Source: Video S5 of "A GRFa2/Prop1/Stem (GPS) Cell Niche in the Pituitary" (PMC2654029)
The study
The authors ask whether the adult pituitary contains progenitor cells. They sort cells carrying the surface receptor GFRa2 from pituitaries dispersed with collagenase, culture them, and test how they grow and what they can become.

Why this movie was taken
It is part of the basic description of sorted GFRa2+ cells kept in suspension in serum-free conditioned medium (SpherM) in uncoated wells. After 5 to 7 days the multicellular clusters, which the authors call spheroids (hollow or compact), were video-recorded alive. Cells are most likely from normal male rats (mouse was also used in the study). Single panel of transmitted light, with no fluorescent marker; colour carries no label. No clock or scale bar is visible; frame interval and scale are not stated. Many frames are repeats (about 386 distinct of 1623).

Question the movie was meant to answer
What do live spheroids look like in the dish, and how do they behave over time?

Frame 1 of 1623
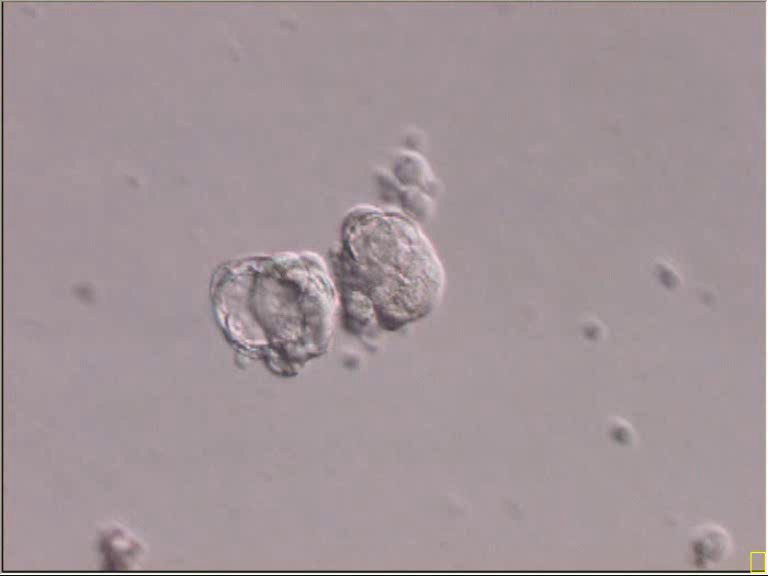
Sorted GFRa2+ pituitary cells have built multicellular spheroids after days afloat, with no coated surface to spread on, so cell–cell adhesion is what holds them together. GFRa2 is a GPI-anchored co-receptor that, in other systems, binds neurturin and signals through Ret. In the adult gland, candidate progenitors line the remnant of the embryonic cleft as an epithelium, so a hollow sphere could be a rebuilt version of that arrangement. In other epithelia, polarised cells seal their borders with junctions and pump ions inward; water follows and a lumen opens. Whether that happens here is a guess, since no junction or polarity marker is shown.

Two organisations sit side by side. One spheroid is hollow: a thin cellular wall surrounds a clear space, probably fluid, while a denser rounded mass occupies much of the interior, either an inner spheroid or a thickened, infolded part of the wall. Its neighbour looks compact, with cells packed throughout and little sign of a cavity. Rounded cells cling to their edges, and a small cluster and single cells lie nearby, perhaps recruits, shed cells or cells that never joined. One frame cannot separate clonal growth from aggregation; the movie can test whether the walls and inner mass move or remodel.

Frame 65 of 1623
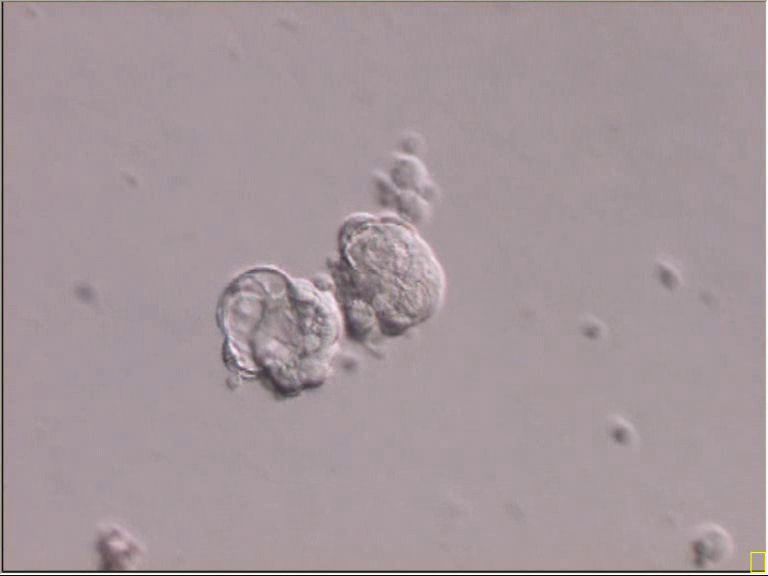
The hollow spheroid is changing its visible form while its compact neighbour holds its shape, so the two organisations differ in behaviour as well as structure. The flat, angular wall on its upper side gives way progressively to a smooth, thin dome crossed by fine lines, perhaps borders between stretched cells or a fold in the wall. Meanwhile the side facing the neighbour turns lobed, with rounded cells standing out, and the inner mass keeps its curved edge against the lumen.

Two causes could act together. Fluid pressure, or relaxing actomyosin tension, could push out a compliant patch of wall. Alternatively, the spheroid could be rolling and bringing another face into view. It also shifts slightly while scattered cells stay put, so stage drift or refocusing is an unlikely cause. A small cell stays at its lower edge, which argues against a large in-plane turn but not a tilt. Total volume cannot be read from one optical plane, so swelling remains unproven.

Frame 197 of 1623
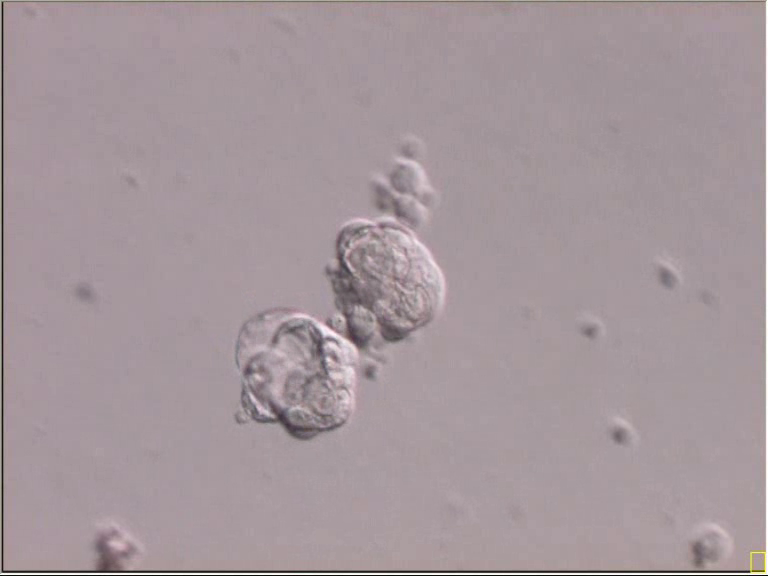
The hollow spheroid is rolling as it travels along its neighbour's flank, covering roughly a third of its own diameter. First the thin-walled dome stands out as a clear bubble beside a crescent of rounded cells. Then, mostly late in the interval, the cell-rich part swings across the view, its curved edges framing hollows while the dome fades. The dome does not keep enlarging, so tilting now explains the earlier shape change better than swelling. The small cell at the lower edge travels along, so it is probably attached near the turning axis.

The crescent appears continuous with the dome, favouring a lopsided wall over a free inner spheroid. Stretched cells probably form the thin part and stacked cells the thick part.

The compact neighbour and its small cluster creep the same way together, by just under a tenth of a spheroid diameter since the start, while the scattered cells do not move at all. That fits push or drag from the rolling spheroid at close contact better than a field-wide current, although the scattered cells may be stuck down. Beating cilia on outward-facing cells could drive the rolling: healthy human nasal spheroids with cilia on the outside can spin about their own axis (PMC5364668). No cilia are resolved here, and local flow or uneven weight remain possible.

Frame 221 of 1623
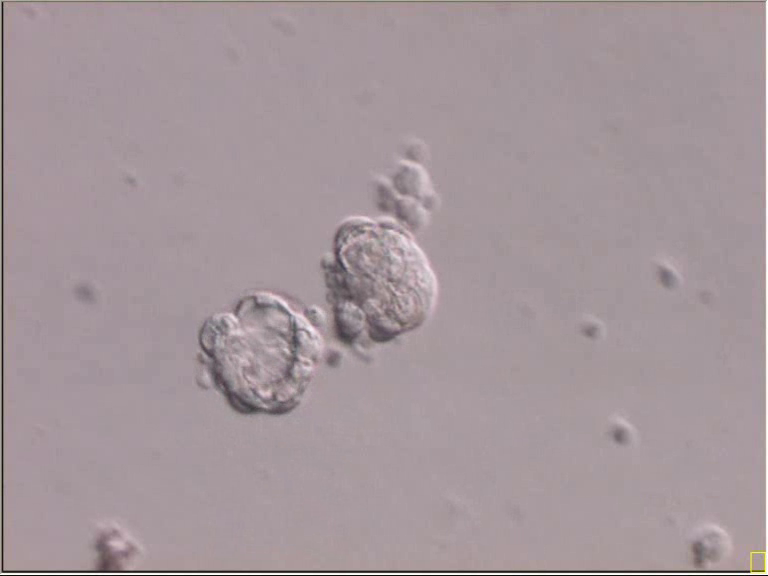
The hollow spheroid keeps rolling and pulls away from its compact neighbour, opening a gap, so the two were only close or loosely touching, not fused. After a near pause, the dome slips from view in a quick turn. A continuous ring of rounded cells now frames a finely textured, paler centre, and a rounded lobe once overlapped by the dome stands out at the edge. Probably the cell-rich wall forms a cup capped by the thin dome, now viewed nearly end-on. This supports a lopsided wall over a separate inner spheroid. Collapse of the dome could look similar; its return would rule that out.

The attached edge cell travels along, and a blurred cell between the spheroids shifts almost equally, though it may not be attached. The neighbour also moves slightly while distant cells stay put. A local current, perhaps made by unresolved cilia, would explain this shared motion, but loose tethering could too.

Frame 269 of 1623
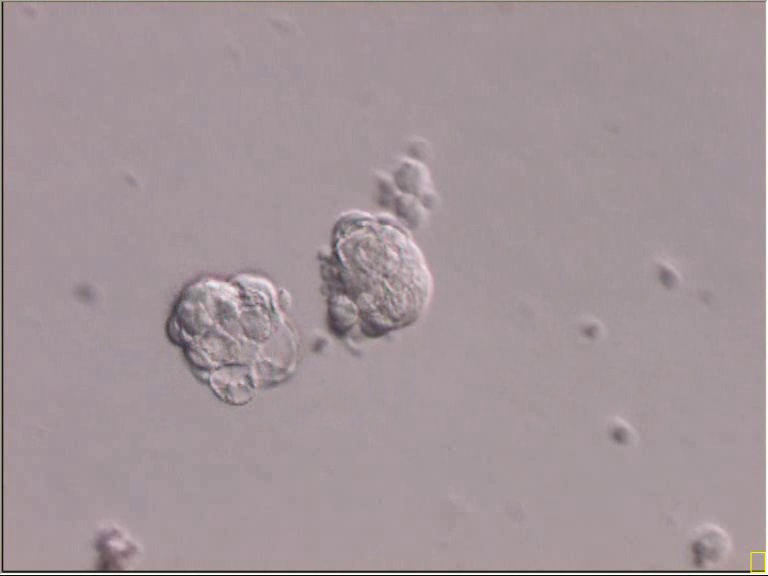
The hollow spheroid keeps rolling and drifting away from its compact neighbour, and its thin wall comes back into view. The ring of cells around a pale centre gives way to heaped, rounded cells, while a smooth, clear bulge appears on the side facing the neighbour, first faint and then sharply outlined. This is probably the earlier dome, which makes collapse unlikely, though a second thin patch is possible. A small, thin-walled lobe crossed by fine lines also emerges at the lower edge, then holds its size. It was therefore probably turned into view rather than newly inflated. It could be a small side cavity or a swollen, vacuolated cell.

Both structures appear on the trailing side, as expected if the spheroid rolls along the well floor. Travel is mostly early and then fades, while the body keeps turning, so turning does not simply follow travel. The blurred cell between the spheroids now lags well behind, so it is not firmly attached as its earlier shared motion allowed. The neighbour creeps slightly toward the departing spheroid while scattered cells stay fixed, which fits a weak local current, of unknown source, or a slack tether.

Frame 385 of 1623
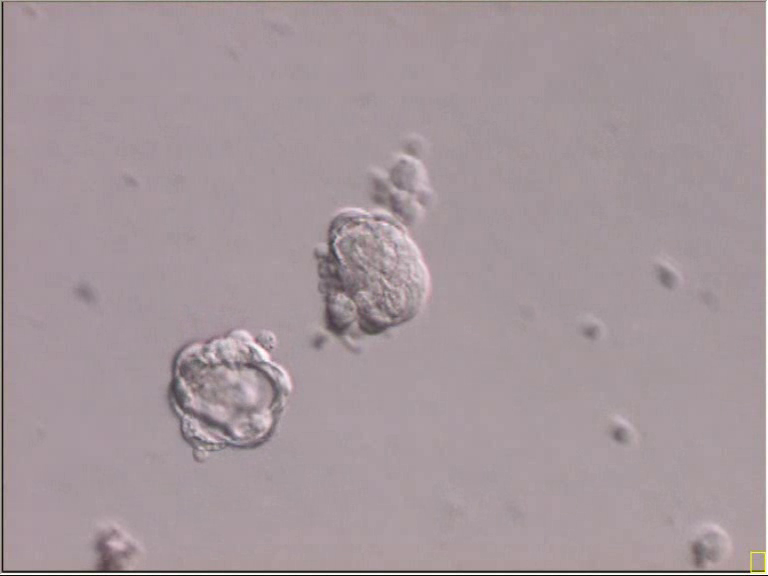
The hollow spheroid keeps turning as it moves away from its neighbour, and this turn supports a cup of thick wall capped by a thin dome. The dome first stands out in profile as a clear bubble on the leading side. The cell-rich rim then sweeps around it until a nearly complete band of rounded cells frames a pale, blurred centre, much as before the last turn. The small lobe merges into the profile during the turn, and a small cell appears near the lower edge. Because the dome returned intact, collapse is now unlikely; with no lasting gain in outline, a filled lumen that keeps its shape fits best.

The spheroid travels a little under half its diameter, yet shows a large change of face. If that is about a quarter turn or more, it slips or spins rather than simply rolling, which weakens my floor-rolling picture. Cilia could provide such torque, but none are resolved, and flow remains possible. The compact neighbour barely moves, and distant cells stay put.

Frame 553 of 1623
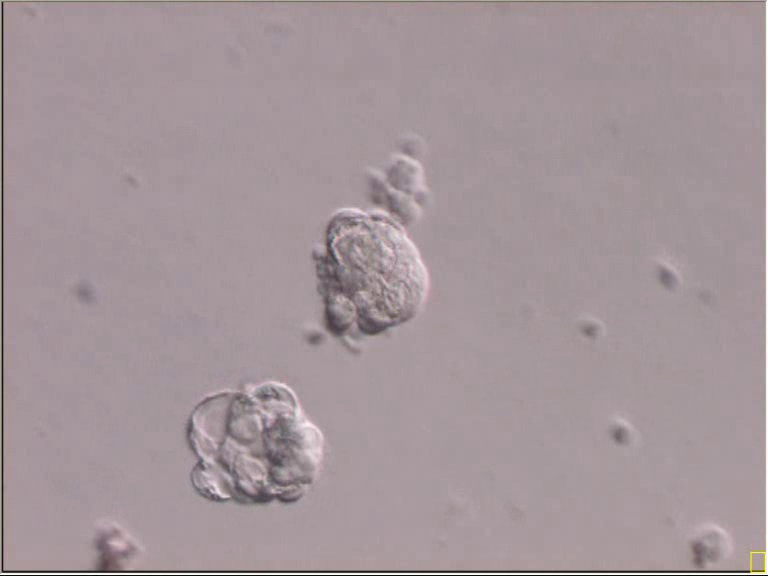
The hollow spheroid slows its travel but keeps turning, so its rotation is largely uncoupled from its movement across the dish. It first glides with the ring of cells facing us, then flips quickly to expose heaped, rounded cells, a clear dome and a side lobe. Afterwards the dome, the lobe and a smaller thin-walled pocket all swing anticlockwise together, by very roughly 40 degrees, while the spheroid advances little.

This coordinated turn indicates a nearly rigid body, held by firm cell adhesion, rather than cells migrating around the wall. Rolling along the floor cannot by itself produce spin in the plane of view, which further weakens that picture. Uneven ciliary beating would fit, but cilia remain unresolved and shear flow could also apply torque.

My single-dome cup was too simple: the wall appears to bear several thin-walled pockets, although their connection to one lumen is unknown. The compact neighbour barely shifts and does not turn.

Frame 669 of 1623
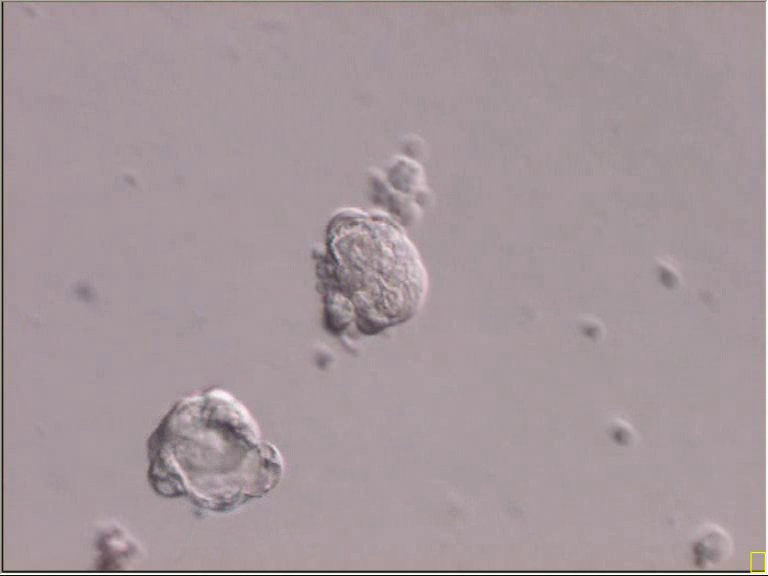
The hollow spheroid first spins almost on the spot, then tips over and moves off. While its centre shifts little, the lower lobe and upper pocket swing anticlockwise together by roughly 40 to 50 degrees, and the clear dome turns into fuller profile. The spheroid then begins to tip in place, bringing the dome toward end-on, and goes on tipping into a cell-rimmed view as it travels about a third of its diameter away from its neighbour. The recording repeats frames during this move, so its true abruptness is uncertain. The side lobe now visible may be the same one, but the change of face prevents certainty.

Sustained spin without much travel is hard to explain by rolling or uniform drift. It fits torque generated by the spheroid itself, perhaps by unevenly distributed beating cilia whose net push varies with orientation. Cilia remain unresolved, and local shear could still contribute. The small blurred cell near the neighbour drifts by about a fifth of a spheroid diameter during the spin while the spheroid hardly travels, which argues against one current carrying both. The compact neighbour does not visibly change.

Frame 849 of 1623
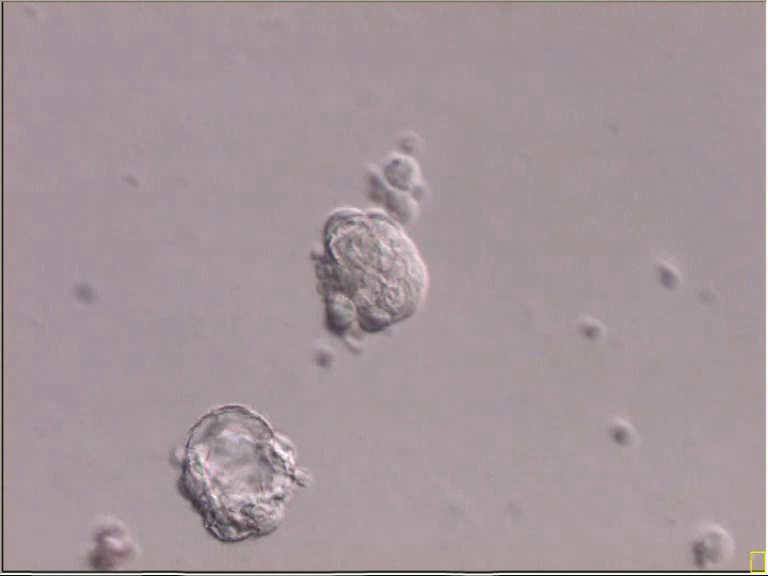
The hollow spheroid keeps spinning anticlockwise and now bends its path in the same sense. It first travels away from its neighbour while tipping quickly, which brings the dome from end-on into profile. It then slows and curves back, while the dome, a knobbly side lobe and a small edge cell all swing round together, the dome by roughly 70 to 90 degrees. Tilting finally brings the cell-rich rim in front of part of the dome.

A body whose thrust is fixed to one side would be expected to steer as it turns, so the curve supports self-generated propulsion, probably by unevenly placed cilia, though none are resolved. However, the bend occurs close to a dark cell cluster, so deflection or flow around it remains possible. The nearby small cell, compact neighbour and distant cells stay almost still, which argues against a shared current.

The dome again returns smooth and unbroken, its wall very thin, consistent with flattened cells enclosing a fluid-filled lumen that withstands repeated tumbling.

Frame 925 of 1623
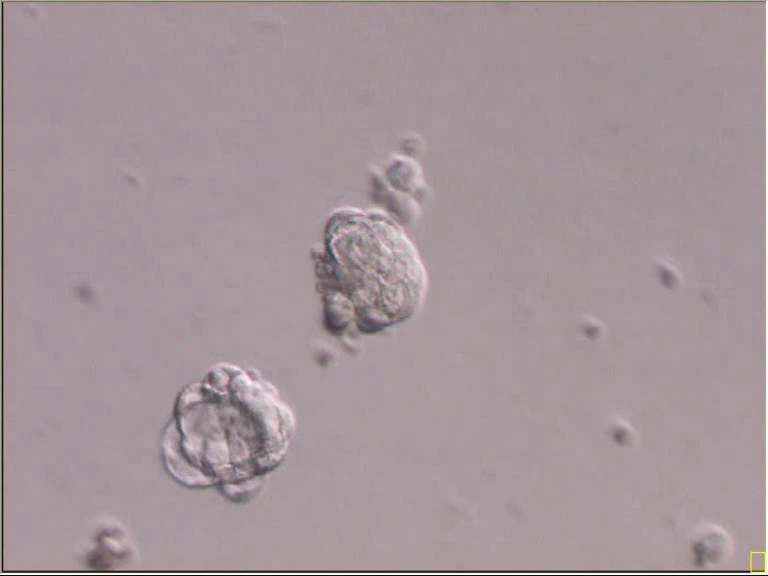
The hollow spheroid keeps spinning anticlockwise, and its path keeps curving the same way even as it leaves the dark cluster behind, so deflection by that cluster alone becomes less likely. It moves about a third of its diameter, ending slightly nearer its compact neighbour. The dome and the knobbly lobe swing together by roughly 70 to 90 degrees. Along the way the body also tips, bringing a ring of rounded cells in front of the dome and a small thin-walled pocket out below.

A bristly fringe on the thick wall is no evidence for cilia: it vanishes in a single step as the whole spheroid's texture softens, so it is a compression artefact. Cilia are still a reasonable guess for the drive. The same study labels beating cilia at one pole of another spheroid (Video S3), and cysts arising from the embryonic pituitary cleft are lined by ciliated epithelium (PMC11920404). Cilia facing the medium here would imply that at least those cells point their apical side outward, which is a guess. The compact neighbour and most scattered cells barely move, again arguging against a shared current.

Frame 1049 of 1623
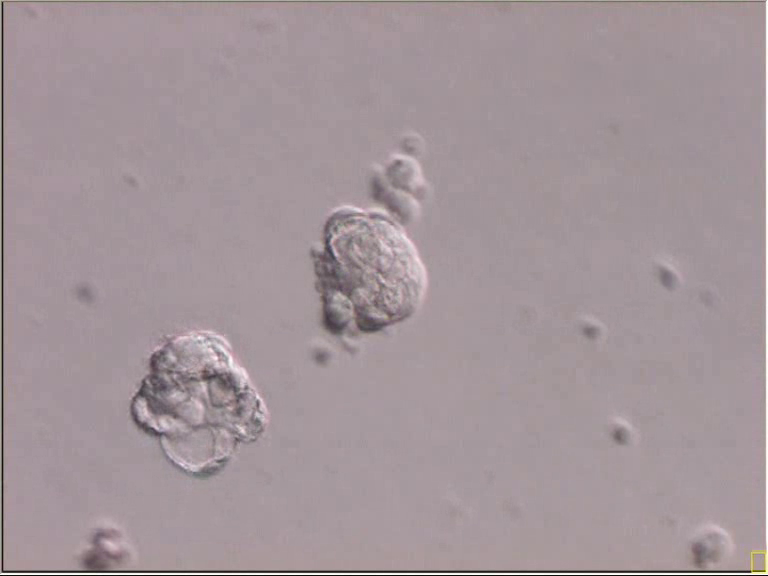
The hollow spheroid keeps spinning anticlockwise while gliding about a third of its diameter, now on a fairly straight course that leaves its distance from the compact neighbour almost unchanged. The dome and the thin-walled lobe beside it swing together by roughly 50 to 60 degrees. The body tips mostly early on, then largely holds its orientation while continuing to move, so turning and travel again vary separately. The latest stretch no longer shows the tight curve, which weakens the idea of thrust steadily fixed to one side.

The tip replaces the cell ring with several rounded compartments around pale centres, and a fine line crosses the dome. These may be partitions, supporting a multi-chambered spheroid, although overlapping walls and borders between flattened cells could look similar.

The cell-rich edge turns rough and bristly at the end, but the whole spheroid's texture sharpens with it, which points to video compression and not to cilia. The neighbour and distant cells stay put, so a shared current remains unlikely; what drives the motion is still unseen.

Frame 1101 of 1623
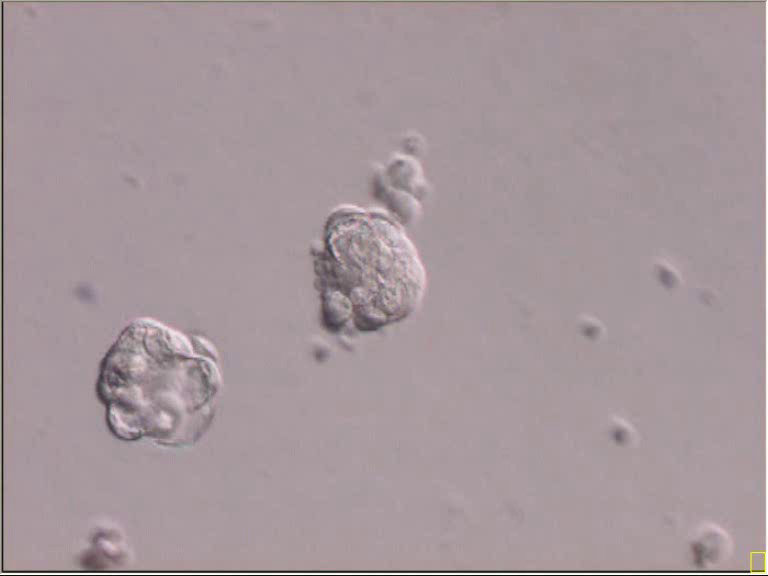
The hollow spheroid keeps moving while it turns, now heading away from its compact neighbour by about a third of its own diameter. It glides with the dome swinging slightly anticlockwise and rounded cells gradually coming in front of it. By the end, cell-rich lobes cover much of the dome, whose thin wall still shows behind them, and a separate thin-walled pocket emerges on the side facing the neighbour. This fits a rigid, multi-pocketed body turned to a new face, with no sign of collapse or fresh swelling.

The rough, bristly texture disappears from the whole spheroid in one step at the end, confirming that it came from video compression; it also makes the change of face look more sudden than it was. The case for self-propulsion rests on the motion itself: the neighbour and nearly all scattered cells stay still, although very local flow remains possible.

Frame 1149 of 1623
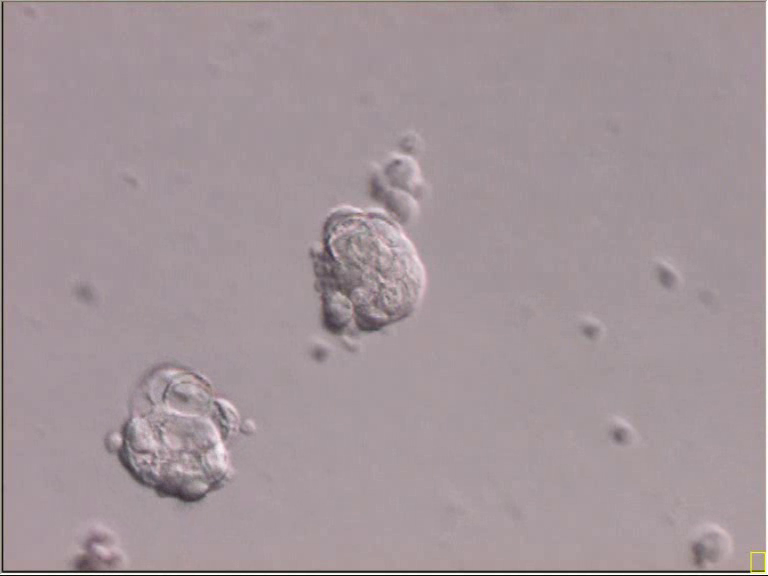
The hollow spheroid tips over during one fast move, then turns slowly almost on the spot, again separating turning from travel. It covers nearly all of its path, about 0.4 of its diameter, in that first part, while the cell-rich lobes give way to a ring of rounded cells and one thin-walled pocket projects from the edge; stuttering frames leave the exact speed uncertain. Afterwards the large clear dome gradually emerges behind the heaped cells, with only a slight anticlockwise swing.

A rounded, thin-walled compartment now appears inside the dome's outline. It could be a chamber nested in the lumen, reopening the inner-sphere idea I had set aside. However, a similar arched pocket stood at the edge before the dome appeared, so one pocket overlapping another is at least as likely. Small rounded cells come into profile on both flanks, probably attached and brought round by the turn rather than newly shed.

The compact neighbour and scattered cells stay put, while the dark cluster begins to shift more clearly. Self-propulsion, perhaps ciliary, still fits, but no cilia are resolved and local flow is not excluded.

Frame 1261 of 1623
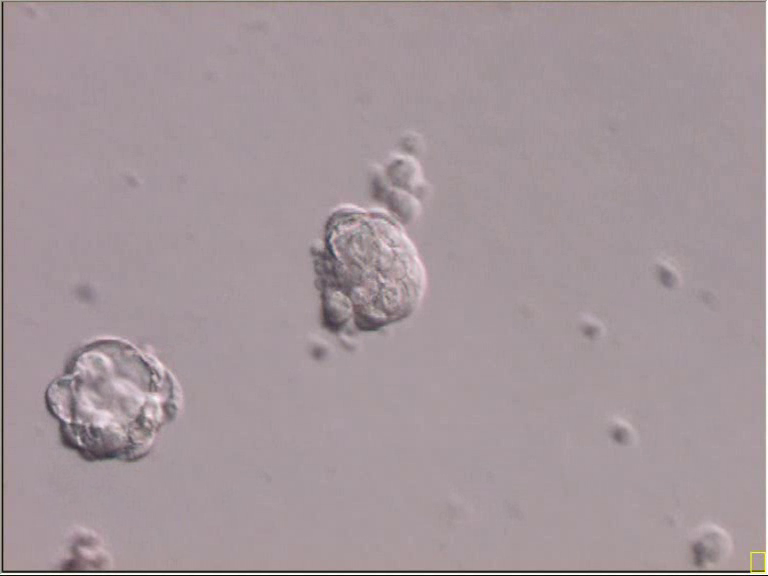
The hollow spheroid loses its anticlockwise spin and begins to turn the other way while gliding a little over half its diameter away from its compact neighbour. Early on, a small flank cell and the dome still swing anticlockwise by roughly 20 degrees. In-plane turning then stalls, and the dome and a side pocket start to swing slightly clockwise. Tipping continues throughout: the dome first widens into view, then its sharp outline surrounds a pale, blurred centre, with heaped cells along one side and thin-walled pockets on both flanks. This fits a filled, stiff-walled body showing a new face better than fresh swelling. It also suggests that the apparent spin sense changes as the body tips over, though tipping makes these angles rough.

The rounded compartment inside the dome blurs and shifts toward the centre while the dome's edge stays sharp. It therefore lies at another depth, which favours an overlapping pocket, though a nested chamber remains possible. The small flank cells drop from profile without appearing in the spheroid's wake, so they are probably hidden rather than shed.

The dark cluster drifts slightly the same way, while a blurred cell nearby and the neighbour stay put. Fluid dragged by a self-propelled, perhaps ciliated, spheroid could explain this, but so could a weak local current; no cilia are resolved.

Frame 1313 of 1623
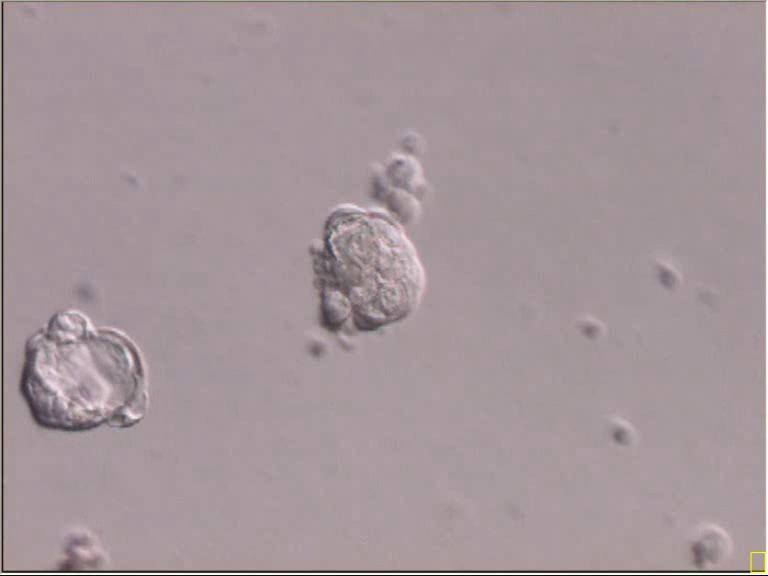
The hollow spheroid settles the nested-chamber question by tipping: the rounded compartment seen inside the dome slides outward, crosses the dome's edge and ends as a small, thin-walled knob projecting from the surface. It is therefore an outer pocket or a swollen cell that had overlapped the lumen in projection, not a sphere inside it.

The spheroid travels about a third of its diameter at a fairly steady pace. Meanwhile the dome and the flank pocket swing clockwise by roughly 30 to 45 degrees, so the clockwise turn that had just begun is now established, although tipping makes the angle uncertain. Thrust from cilia fixed to the body could reverse its apparent sense after a flip, but none are resolved and local flow remains possible.

The dome stays smooth around its clear lumen, consistent with a sealed wall. The neighbour and the nearby blurred cell barely move, which again argues against a field-wide current.

